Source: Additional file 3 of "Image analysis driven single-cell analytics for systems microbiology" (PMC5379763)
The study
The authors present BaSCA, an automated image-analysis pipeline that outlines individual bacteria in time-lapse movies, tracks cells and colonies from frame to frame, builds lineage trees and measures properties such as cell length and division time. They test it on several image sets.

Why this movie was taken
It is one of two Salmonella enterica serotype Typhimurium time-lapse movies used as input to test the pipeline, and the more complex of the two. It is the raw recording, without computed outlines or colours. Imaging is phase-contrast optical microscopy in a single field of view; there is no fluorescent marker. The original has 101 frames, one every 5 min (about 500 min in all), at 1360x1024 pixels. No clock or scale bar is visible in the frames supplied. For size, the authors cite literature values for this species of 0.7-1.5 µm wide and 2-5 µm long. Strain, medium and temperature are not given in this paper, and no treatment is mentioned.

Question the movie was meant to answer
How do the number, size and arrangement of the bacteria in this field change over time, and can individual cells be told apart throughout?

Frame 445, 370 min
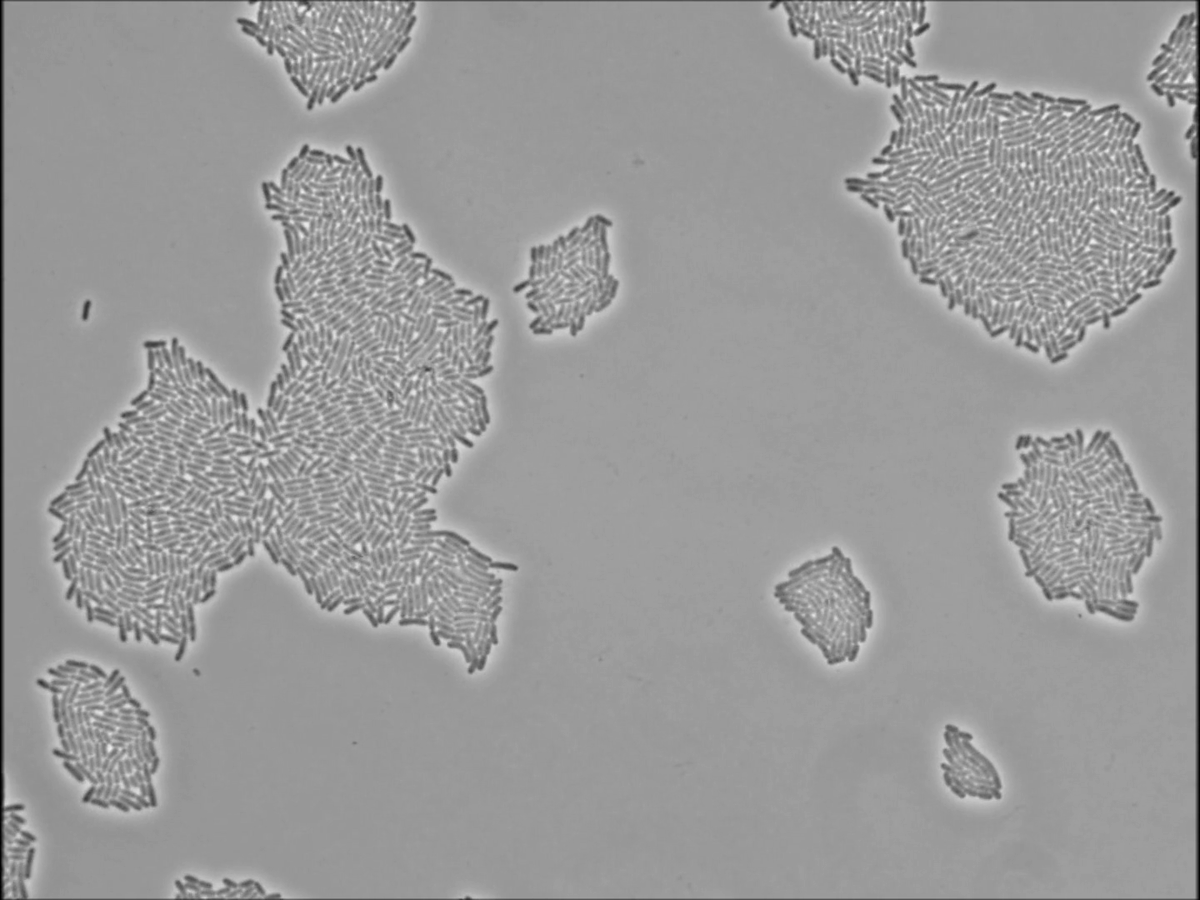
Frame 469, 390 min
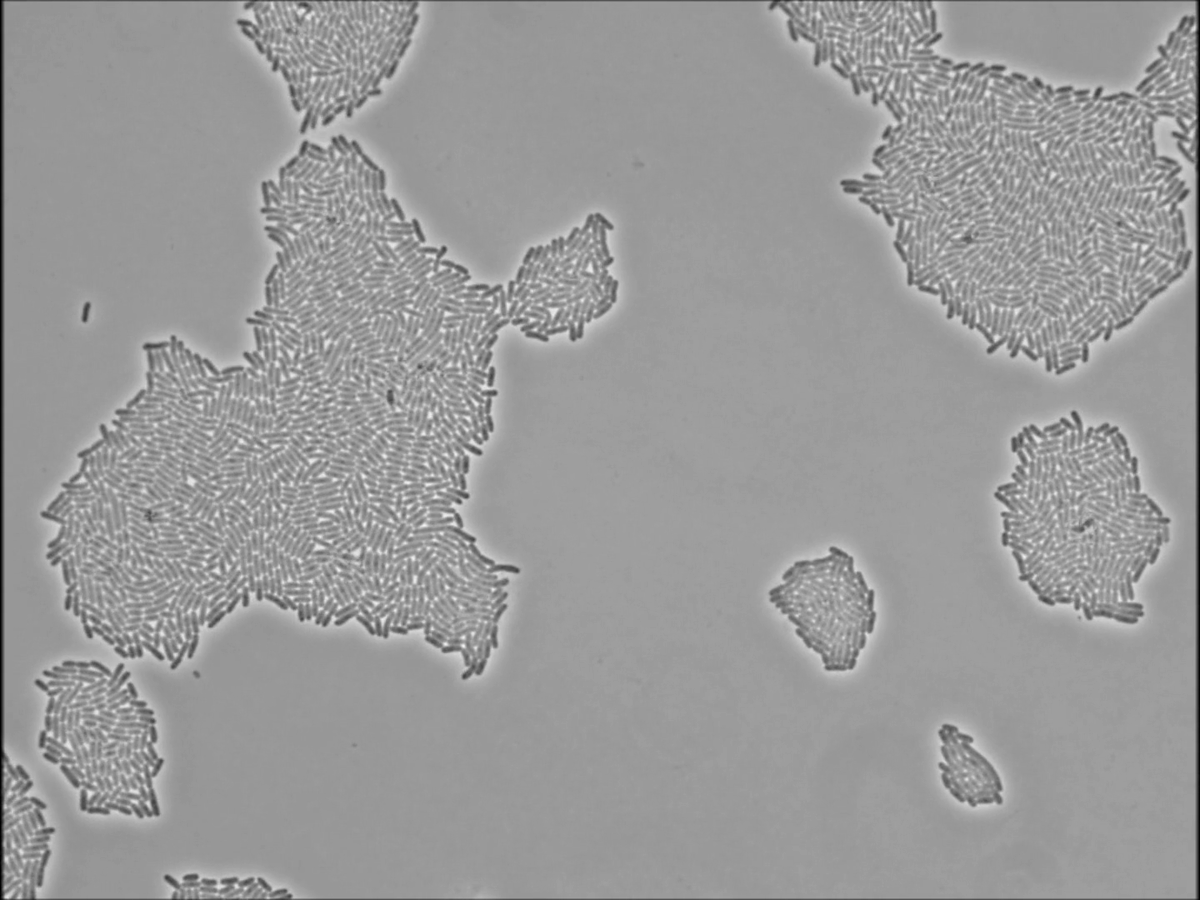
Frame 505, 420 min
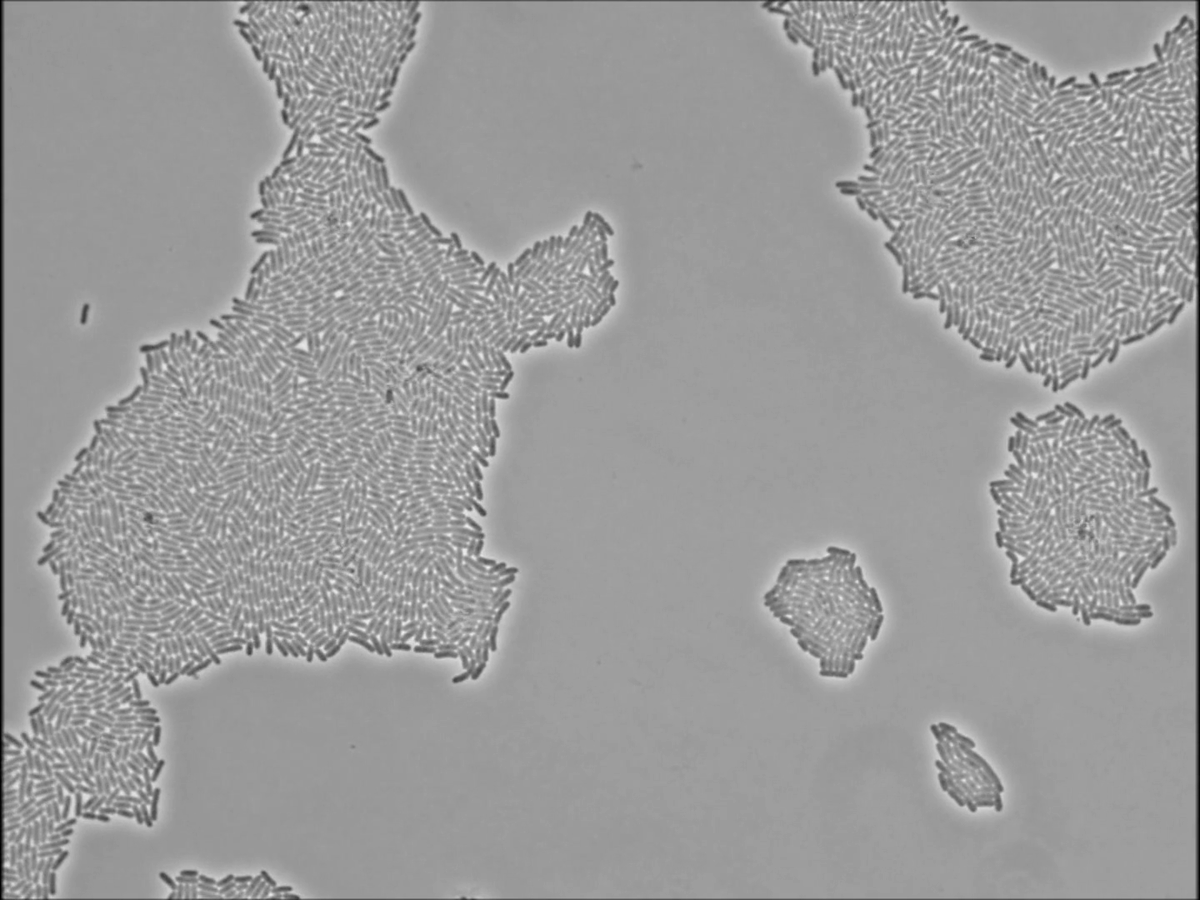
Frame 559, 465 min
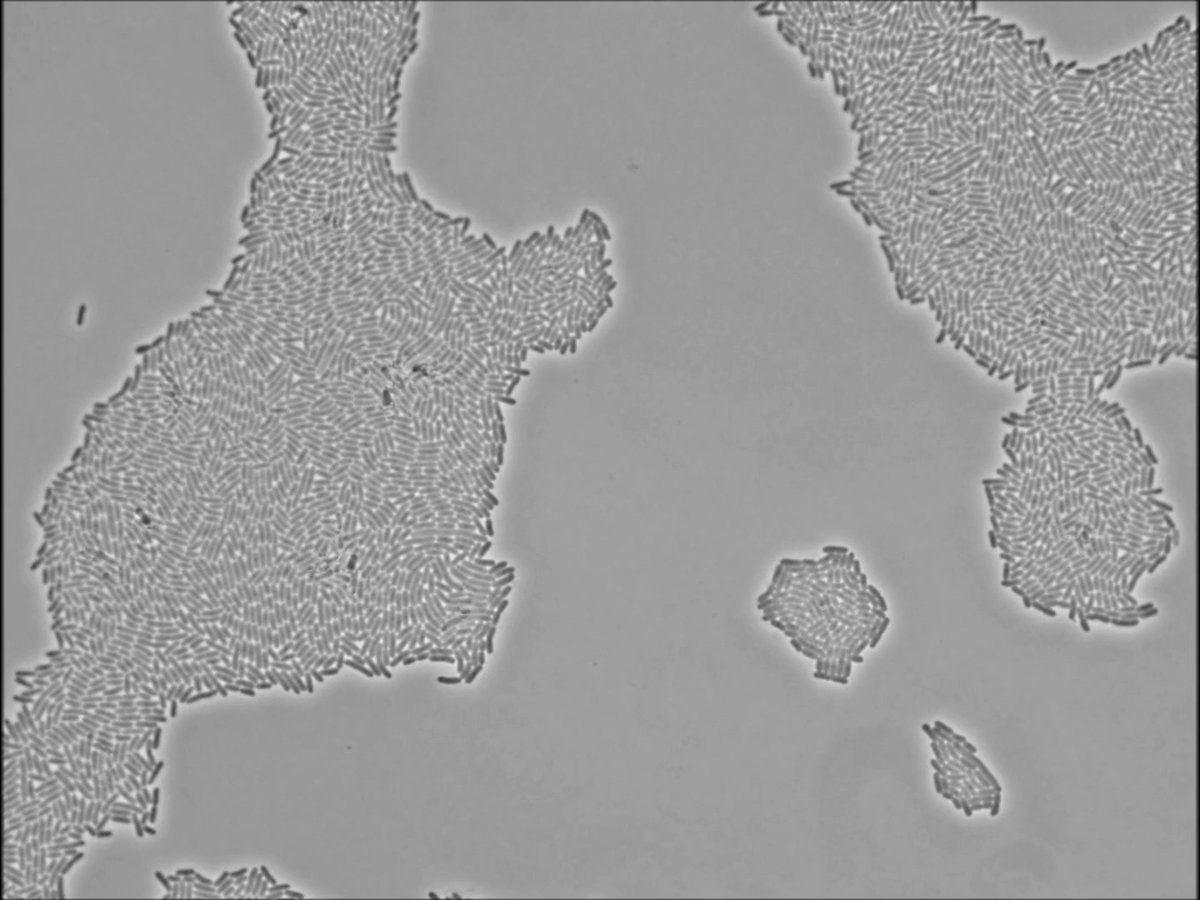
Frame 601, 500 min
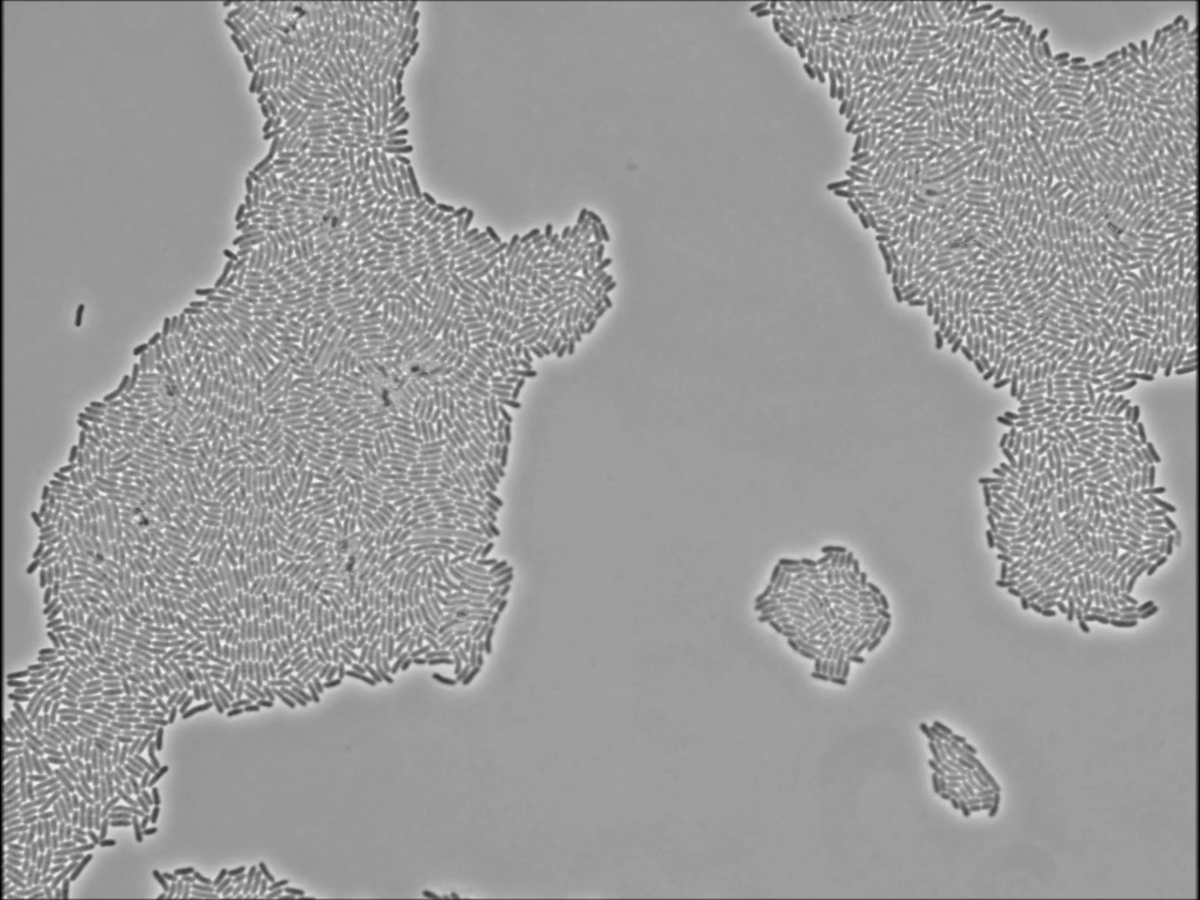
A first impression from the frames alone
The dark sites inside the late sheets lie where the original founder cells were deposited. The notes treat the dark spots (from about 370 min) as scattered tilted, overlapping or dying cells. The contact sheets show a pattern. The far-left rod never grows, so it works as a built-in position marker and shows a small, smooth field drift. After correcting founder positions for that drift by eye, seven of the eight growing founders in the close-up have a dark or faintly dark site within roughly half a cell length of their 0 min position. These are both founders of the mixed cluster, both of the leftmost pair, the small left founder, the founder above the cluster and the one below it. The spots in the upper-right sheet and right-hand family also lie close to founder positions. The two mixed-cluster founders were only a few cell lengths apart and merged by 130 min, yet each has its own site. Pressure at the centre of a merged colony would not easily predict two. Inference: the founder site keeps a local memory. Candidates are a dent in the pad, residue or envelope material left on the surface, an adhesive old-pole descendant that never left, or each family's stress centre staying at its birthplace. Sites appear late, after hours of growth, so crowding may be needed to reveal them. Positions are estimates from contact sheets.

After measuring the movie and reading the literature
Crowded bacterial sheets mark where founder cells landed
In one movie, hours after single Salmonella cells had grown into merged sheets of thousands, small dark spots appeared within half a cell length of where most of the first cells had landed, even at a few places that the original cells' descendants had measurably moved through.

What this movie cannot settle comes first: there is no z-stack, each family's own centre was not tracked after merging, single cells were not followed through the sites, and the effect did not appear in the averages of the one independent movie (0 of 3 founders).

Single Salmonella cells were filmed until their descendants merged into sheets. Late on, small dark spots appear inside the sheets, and the first reader claimed that they lie where the founders lay. They do. With drift measured from an inert rod and a speck, 14 of 17 founders are at or above the 94th percentile of darkness at the end, and most strong spots are 2-8 px from a founder, under half a cell length. Sliding the founder pattern over the image gives one sharp match, at the measured drift and not at zero. That excludes chance and a camera ghost.

Is this merely each colony's centre, where E. coli monolayers are known to pile up (PMC4208374)? For isolated colonies the two coincide. In three early-merged pairs all six founders have a spot although the cluster centre is 13-35 px away. This rules out the cluster centre but not each family's own centre. Cells did move through some sites: of 12 traced, 3 had been refilled from 20-25 px away, 4 from 11-13 px and 5 from less. Of 7 spots measurable at both late times, two held still while neighbours moved 8-11 px; two moved as much as or more than their surroundings; the other three are intermediate or uninformative.

The averaged mark is elongated along the founder axis. Six of 14 sites agree within 12 degrees and two disagree by more than 45. The effect leans on four strong sites, and weak alignment is present before the darkness, so it is suggestive only.

I infer, at about 55%, that founders altered their support and the crowded sheet later left the plane there. The crops look like cells above or below the sheet, but this is untested, as is dent versus residue. A glued descendant is less likely: none was obvious at four sites, and one inert rod was displaced or turned when reached.

The source paper's passages and supplement passages read do not mention the spots; Fig. 9 shows some without comment. The nearest opened paper, PMC4208374, places second layers at colony centres or collision points. What remains new is the match to individual founder positions in merged sheets, in one movie, after a limited search.

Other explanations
1. Stress centre: out-of-plane growth at each family's own centre (about 25%). For: unmerged families keep their centroids 0-7 px from founders; PMC4208374 finds invasion near colony centres; 5 of 12 sites were refilled from under 10 px. Isolated colonies cannot discriminate. Against: in 3 early-merged pairs (M1/M2, L1/L2, UR1/UR2) all 6 founders have a site, though cluster centroids lie 13-35 px away at frame 281. That excludes the whole-cluster centre, not each family's own centre, which was not tracked.
2. A founder-lineage cell glued by its old pole (about 15%). For: old-pole adhesion is known; dark rods at M2 and L1 persist. Against: no obvious fixed cell at 4 sites (M2, L1, B, M1) at frames 325-391; PMC5856753 reports oldest cells at the periphery in E. coli; the one inert rod reached by a colony was displaced or turned (1 of 1). A cell hidden beneath the sheet is not excluded.
3. Camera ghost or processing residue (<2%): darkness at zero offset 3.6 against 33.
4. Chance or selection by eye (<1%): rejected by the shift test.
5. Debris under founders (about 2%): an engulfed speck does look dark, but it was visible from the start; recurrence at 14 of 17 founders is unlikely.

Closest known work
Nearest: PMC4208374 (opened, passages). E. coli between glass and agarose. Same: late second layer near the colony centre (d about 0.2). Differs: explained by compression and friction with agarose treated as elastic; in colliding colonies invasion often starts near the collision point, on ground not previously occupied. Left as new here: spots at the individual founder positions of already merged families, and a tendency to lie along the founder axis; neither was found in the passages read.
PMC5856753 (opened, passages): polar adhesion sets the size at which a second layer forms at the colony centre. Differs: adhesion foci are dynamic, oldest cells go to the periphery; no founder-site memory found.
PMC5740163 (not opened, abstract): deliberately imprinted agarose traps cells, so pads can hold cell-sized pits.
PMC6180060 and PMC11754464 (not opened, abstracts): defects and stress in bacterial layers; a possible other locator of layering, not tested here.

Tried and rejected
Camera ghost (zero-offset score 3.6) and random placement. The inert rod as source of the right-hand family's spot: it sits at that colony's edge, far from the spot. Earlier dark sites: no founder darkness at frames 301-355 (z -0.2). Replication in SalPhase: not found in averages. A stationary cell at 4 sites before onset: none obvious, not resolved. The first shape analysis returned no output and was rerun more lightly. Dark objects at the upper-right mask edge were not used as sites.

